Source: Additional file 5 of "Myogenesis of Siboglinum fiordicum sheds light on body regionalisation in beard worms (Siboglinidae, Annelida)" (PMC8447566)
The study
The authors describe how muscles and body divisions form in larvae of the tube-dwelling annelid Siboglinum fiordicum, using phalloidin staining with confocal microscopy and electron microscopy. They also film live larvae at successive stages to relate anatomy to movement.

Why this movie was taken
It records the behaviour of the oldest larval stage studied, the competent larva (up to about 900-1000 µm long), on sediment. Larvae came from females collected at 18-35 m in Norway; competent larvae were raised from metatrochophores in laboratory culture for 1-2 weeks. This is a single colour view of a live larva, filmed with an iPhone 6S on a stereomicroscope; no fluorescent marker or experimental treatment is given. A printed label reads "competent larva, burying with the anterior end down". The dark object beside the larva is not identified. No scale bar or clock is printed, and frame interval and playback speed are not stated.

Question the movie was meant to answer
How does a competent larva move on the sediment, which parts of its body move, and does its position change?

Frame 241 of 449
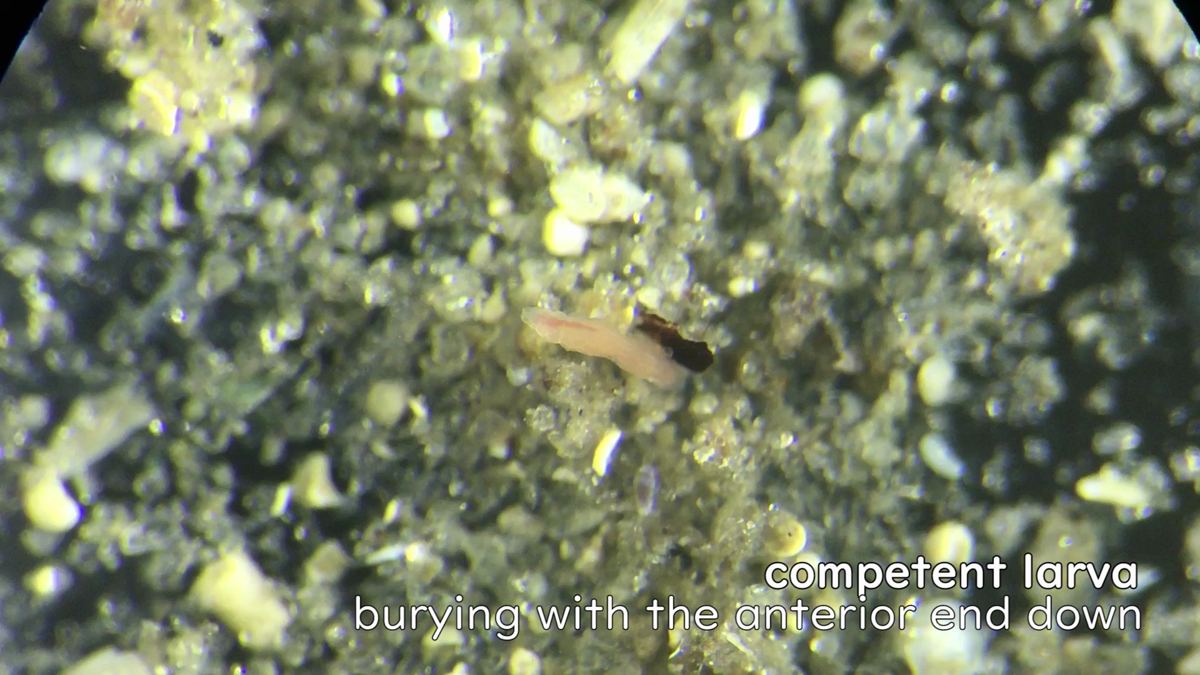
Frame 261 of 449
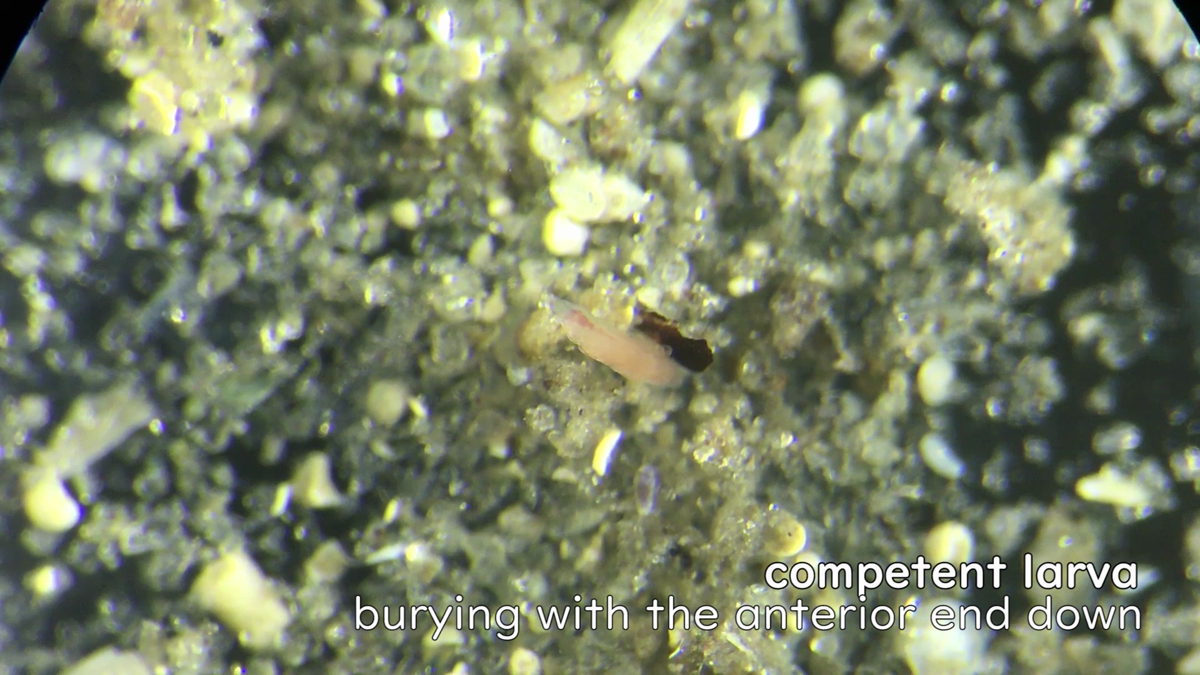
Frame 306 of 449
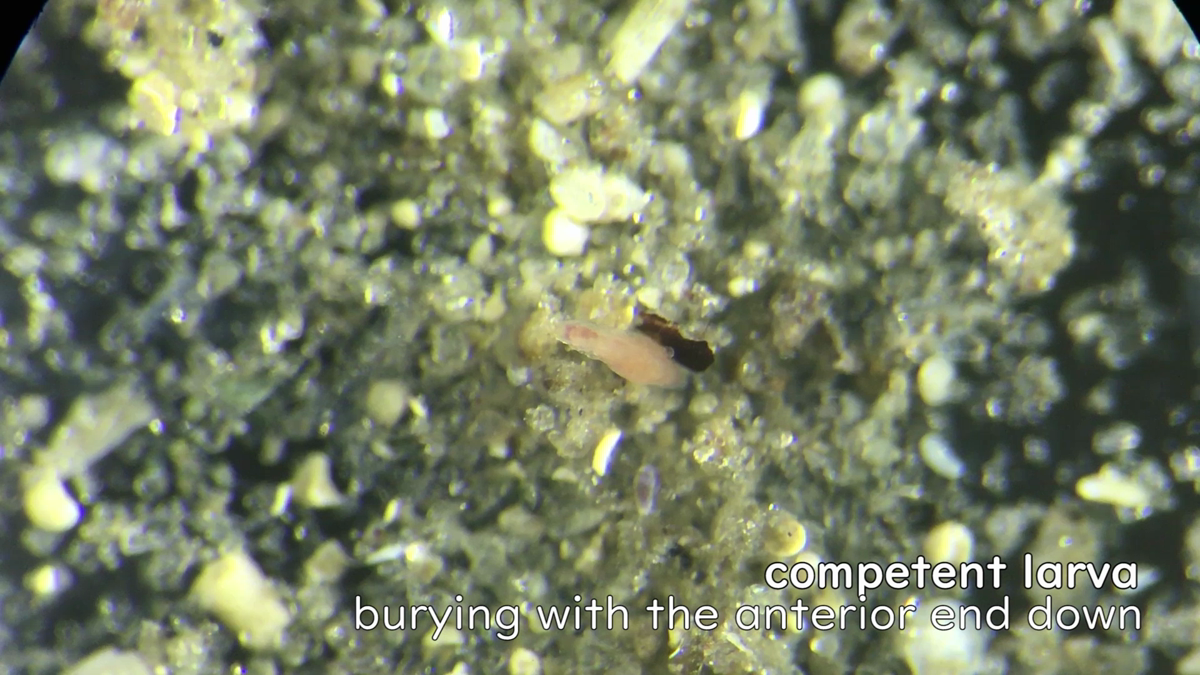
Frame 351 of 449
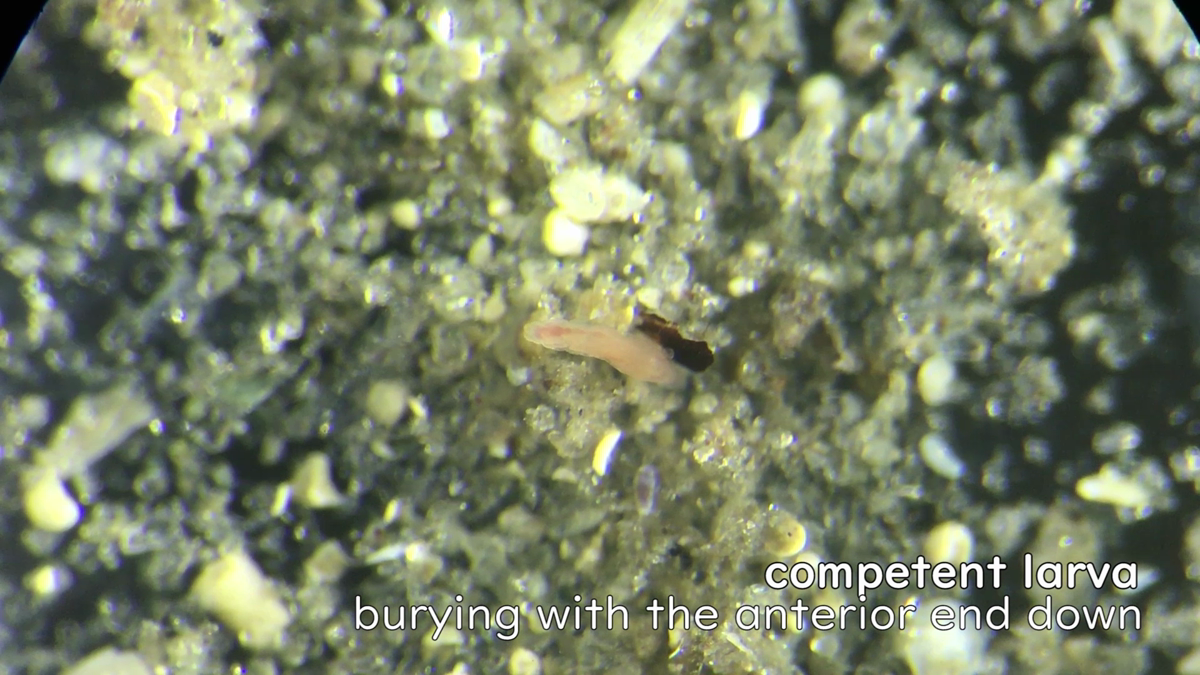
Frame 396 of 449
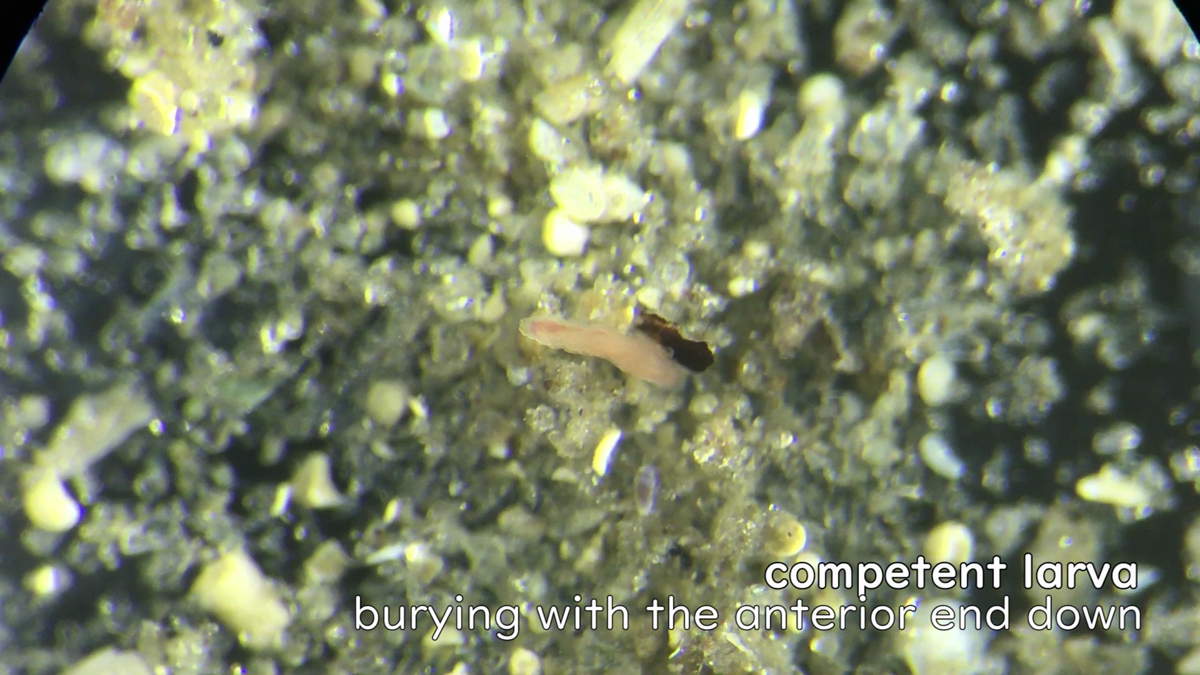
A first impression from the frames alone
Shortening swells only part of the trunk, producing a club shape that outlasts the start of re-extension. Seen: at greatest shortening (275-295) the half of the body nearer the far end becomes stout while the reddish end stays narrow. At 316-326 the reddish region is already slim and reaching out while the other half is still thick. Width therefore does not rise and fall uniformly. Inference: the two regions may be controlled separately or differ in stiffness, and fluid or yolk may be pressed toward the buried side. A swollen region near the sediment could hold the body, as widened regions do in soft-bodied burrowers generally. It may also mark a functional body division, which is the subject of the study. The thicker part may simply contain more yolk, or lie closer to the lens.

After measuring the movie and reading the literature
Burrowing worm larva bulges mainly in one half
In the one shortening cycle of the one beard-worm larva in this movie, mainly the half nearer the buried end fattened, and it was still fatter than at rest after the free half had returned to its resting width.

What could not be tested comes first: no septum, annulus or muscle activity is visible, so separate control, a body-division boundary and anchoring remain open. The result is one shortening cycle in one competent Siboglinum fiordicum larva.

The larva lies on sediment with, according to the label, its anterior end down. It shortens once and re-extends. The first reader saw the half near the buried end become stout while the reddish free end stayed slim, and saw the stoutness last into re-extension. As a description, this holds.

I outlined every third frame and measured width along the midline. Visible length fell from 174.5 to 131.9 px. Width at 50-70% of visible length from the free end rose from 31.3 to 46.0 px, while width at 10-30% did not rise (30.1 to 26.7 px). Leaving the contracted frame out of training kept the bulge (44.9 px) but not the narrowing (29.1 px). At frames 320-328, with length at 148 px, the bulging zone was still 23% wider than at rest and the free half was near its resting width. At a fixed distance from the far end, the bulge went from 34.7 to 46.1 px, then 40.3 px at frame 321 and 36.1 px at frame 440.

That persistence need not be a delay. The body was still 15% shorter than at rest, so some extra girth is expected. Compared at equal length, with allowance for a translucent tip missing from one outline, the difference shrinks to about 1 px or nothing.

The likely explanation is ordinary: shortening at constant volume, with girth gained mainly in the anterior half. Estimated volume was nearly steady, which argues against tilt as main cause. Muscle layout differs along the body, and fixed contracted larvae of the previous stage bulge regionally. A yolk-packed gut could produce the same bulge passively. Fluid transfer rests on a doubtful landmark. A small thickening passed from the free half toward the buried half near frame 255, once.

In file 6, the one other movie measured, a competent larva also widened unequally, but at its free end, and persistence was contradictory. Whether that end is the head is not stated.

The source paper already says the anterior half shrinks and stretches during burrowing, citing this movie. Regional dilation in burrowing worms is well known. What is left is a measurement of uneven girth: real, small, and of a known kind.

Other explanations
1. Passive yolk-rich or more compliant anterior half bulging without separate control: about 45% as a contributor. For: competent larvae have a yolk-packed gut (PMC9613708); file 3 shows a permanently stout half at the earlier stage. Against as a full account: resting width here is nearly uniform (30-34 px). Width data cannot separate it from regional muscle control.
2. Fluid or tissue pressed from slim to stout half: about 25%. For: volume on the far side of the red patch rises 95 to 107 and the red side falls 28 to 20. Against: landmark read by hand, the red streak may be moving blood, the red side stays at 19 at f327 when re-extension is under way, and the mask loses the tip.
3. Tilt, roll or focus: about 10% as main cause. For: the free tip is translucent or out of focus at about 249-267. Against: the stout half widens by 33-47% in place and estimated volume is about constant.
4. Buried tissue drawn out of sediment: about 5%. Constant estimated volume and the unmoved far end argue against it.
5. Uniform widening: excluded in this cycle by the band factors 0.88, 1.11, 1.47, 1.18, and with f285 left out of training (29.1 px at the red end, 44.9 px in the bulge).

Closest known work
Nearest: PMC8447566 (source, opened): same larva; states that the anterior half shrinks and stretches and that the forepart uses peristalsis. Left as new: only the measured, uneven girth change in one cycle.
PMC9923007 (opened in passages): review of soft burrowers; dilated regions anchor, contraction waves can travel forward, septa allow regional pressure. Same principle; no Siboglinum larva in the passages read.
PMC9613708 (opened in passages): ultrastructure of competent S. fiordicum; yolk-filled gut; no movement analysis in those passages.
PMC9613577 (keyword search only): S. fiordicum in the laboratory; no match for larva, burrow, burying or contract.
PMC11261639 and PMC11177778 (abstracts only): general hydrostatic skeleton mechanics.
Bakke's older developmental work, cited by the source, was not read.

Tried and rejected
A simple redness threshold missed the body edge; replaced by the trained classifier. The red patch was rejected as a firm tissue landmark, since its streak changes length and may be blood. A lag between length and girth was rejected as unproven after allowing for the translucent tip missing from the mask at f249. Anchoring rejected as unsupported: the larva returns to about its starting length with no visible net burial. The width step could not be matched to the annulus or a septum. Movies 3 and 4 were not measured. One paper id was mistyped and opened an unrelated article, not used.

